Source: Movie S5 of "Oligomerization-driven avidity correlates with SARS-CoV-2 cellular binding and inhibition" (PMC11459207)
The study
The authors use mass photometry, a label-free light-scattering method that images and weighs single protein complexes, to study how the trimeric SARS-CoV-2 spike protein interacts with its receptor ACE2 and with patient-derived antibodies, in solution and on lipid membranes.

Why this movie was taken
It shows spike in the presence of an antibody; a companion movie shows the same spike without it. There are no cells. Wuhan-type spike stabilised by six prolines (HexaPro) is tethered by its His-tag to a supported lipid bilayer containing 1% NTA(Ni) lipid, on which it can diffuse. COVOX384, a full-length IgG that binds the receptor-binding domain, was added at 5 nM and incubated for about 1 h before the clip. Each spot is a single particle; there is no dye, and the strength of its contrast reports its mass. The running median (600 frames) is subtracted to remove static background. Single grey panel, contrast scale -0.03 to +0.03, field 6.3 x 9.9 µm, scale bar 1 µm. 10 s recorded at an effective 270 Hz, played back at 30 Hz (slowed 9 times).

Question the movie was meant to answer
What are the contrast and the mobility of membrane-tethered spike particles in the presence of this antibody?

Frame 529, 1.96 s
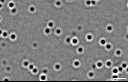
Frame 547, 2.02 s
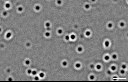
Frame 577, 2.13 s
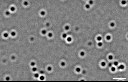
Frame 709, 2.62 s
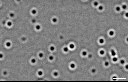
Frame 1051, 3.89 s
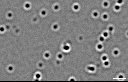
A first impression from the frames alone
A heavy complex steps like a free diffuser but stays in a sub-micrometre patch for about 3 s. Read by eye from the sheets, about 14 positions between 1.96 and 5.14 s all lie within about 1.0 x 0.7 µm, and the first and last are less than 0.2 µm apart. Steps over about 0.25 s remain near 0.4 µm. Free motion at the noted 0.25 µm²/s should give about 1.8 µm rms displacement over 3.2 s. Note 6 tested only lags of 0.08-0.21 s, where confinement would not show. The complex could be corralled by crowding, held by an intermittent bilayer or glass defect, or elastically tethered, for example by an IgG link to an immobile spike that median subtraction hides. A compact random walk is unlikely but possible, and the patch was chosen after viewing.

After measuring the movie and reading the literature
One spike cluster lingers; chance can explain it
One cluster of about four antibody-linked spike proteins stayed within a patch about 1.2 micrometres wide for 3 seconds, but with 19 long tracks to choose from, free random walks give one this compact in roughly a quarter of trials, so trapping is not shown.

What could not be tested comes first: without the unsubtracted video, a static scatterer or tether under the patch cannot be looked for, and only two heavy complexes were tracked long enough to compare.

What is seen: one cluster, with the mass and mobility of about four spike trimers, wandered 1.9 µm into the middle of the membrane and then, from 1.94 to 5.15 s, kept to an area 1.2 x 1.2 µm. Its radius of gyration was 0.35 µm, and its mean squared displacement flattened near 0.3 µm² after 0.6 s. The first reader described it well. That antibody links hold the cluster together is inferred.

Is it held? With the window fixed in advance, a free walk would seldom do this (P 0.006-0.04 depending on D; MSD 0.006-0.024; restoring-force test 0.025). But it was chosen for looking compact. Letting the window slide gives 0.017-0.025 for this track; letting its length vary too, 0.07; counting all 19 long tracks, 0.2-0.27. If only the two heavy tracks are counted it is 0.046, so the verdict depends partly on the family chosen. The restoring-force test with a free window gives 0.22. It would have found a pull of 6 /s 99% of the time but 4 /s only 72%. So tight trapping is disfavoured and weak holding is open.

Supporting marks of a trap are few. Twenty lighter tracks crossed the patch near their normal speed, with a median stay of 0.19 s. Neighbour density shows only a small excess. None of 18 other long tracks here, and none of five in the ACE2 movie, is as compact; the antibody-free movie has no long tracks to compare. Movie S2 was not analysed.

One measurement goes the other way. Oligomer tracks slow at long lags more than simulated linked tracks do: 0.45 to 0.30 over 2 s for the likely dimers against 0.45 to 0.40, and 0.19 to 0.10 for the other heavy track. The lighter class slows in the ACE2 movie too. Linking errors may explain this for the lighter class; mild bilayer heterogeneity is not excluded.

The paper measures diffusion from single-frame steps and calls it Brownian; the figures opened (2, 4, S5, S6, S14) show no long-lag analysis. That random walks mimic confinement is stated in PMC3337278, and PMC13056362 advises correction for many tracks.

Verdict: lingering confirmed in one complex; confinement not supported.

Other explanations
1. Weak, intermittent tether or bilayer/glass defect acting on large complexes, such as an IgG link to a hidden immobile spike. About 10%. For: flat MSD; borderline P when only the heavy tracks count (0.046). Against: not significant over the 19 tracks; lighter particles pass freely (this does not exclude an RBD- or size-specific tether); the other long heavy track is not as compact. Authors check washed bilayers for strong scatterers. Direct test not possible without raw video.

2. Mild long-lag slowing of all oligomers, of which this is the extreme. About 7%. For: apparent D of the A 160-245 class falls 0.45 to 0.30 over 2 s, and 0.47 to 0.36 over 1 s in S3; simulated linked tracks fall only 0.45 to 0.40. The pooled heavy class falls 0.25 to 0.14 (simulated 0.23 to 0.20), and the other long heavy track alone falls 0.19 to 0.10 at 2 s. Against: few independent long tracks; mislinks in real crowds are not fully modelled.

3. Corralling by visible neighbours. About 2%. Density at 0.39-0.62 µm is 0.72 per µm² around the complex, 0.62 and 0.59 around lighter classes, 0.43 farther out: a small excess.

4. Tracking or display artefact. About 1%. Saturation modelled; residuals near noise; identity followed by eye.

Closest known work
Nearest: PMC3337278 (opened, passages). Same: it states that 'a random walk can temporarily mimic confinement', the effect that best explains this. Differs: AMPA receptors on neurons and simulations, not spike.

PMC11459207 (opened): the source; oligomers, D falling as 1/size, motion called Brownian. Differs: no long-lag or single-complex test in what I read.

PMC8490153 (opened, passages): dynamin on bilayers by the same method; over 95% of species show one diffusive mode; Brownian at the lags tested. Differs: other protein, short lags.

PMC13056362 (opened, passages): likelihood-ratio confinement test, with correction for many tracks. Same statistical point.

PMC8490154 (not opened; abstract only): mass-sensitive tracking on bilayers.

Left as new: nothing established.

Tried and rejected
- Saturation, poor localisation or identity swap before 5.3 s: rejected.
- Sticky or slow spot for lighter spikes: local D map shows none; central occupancy by A 160-245 is moderately raised (1.2-1.8 times the mean), but stays in the patch are short.
- Crowding: small neighbour excess only.
- Field-of-view loss and linking as the whole cause of falling apparent D: simulation explains only part; the rest is unexplained.
- My first wording, 'about half of comparable movies', rested on linked simulations that include mislinks; replaced by the link-free 0.2-0.27.
- First runs on S2-S4 returned nothing; S3 and S4 were redone. One statistics script crashed because S4 has no long tracks.

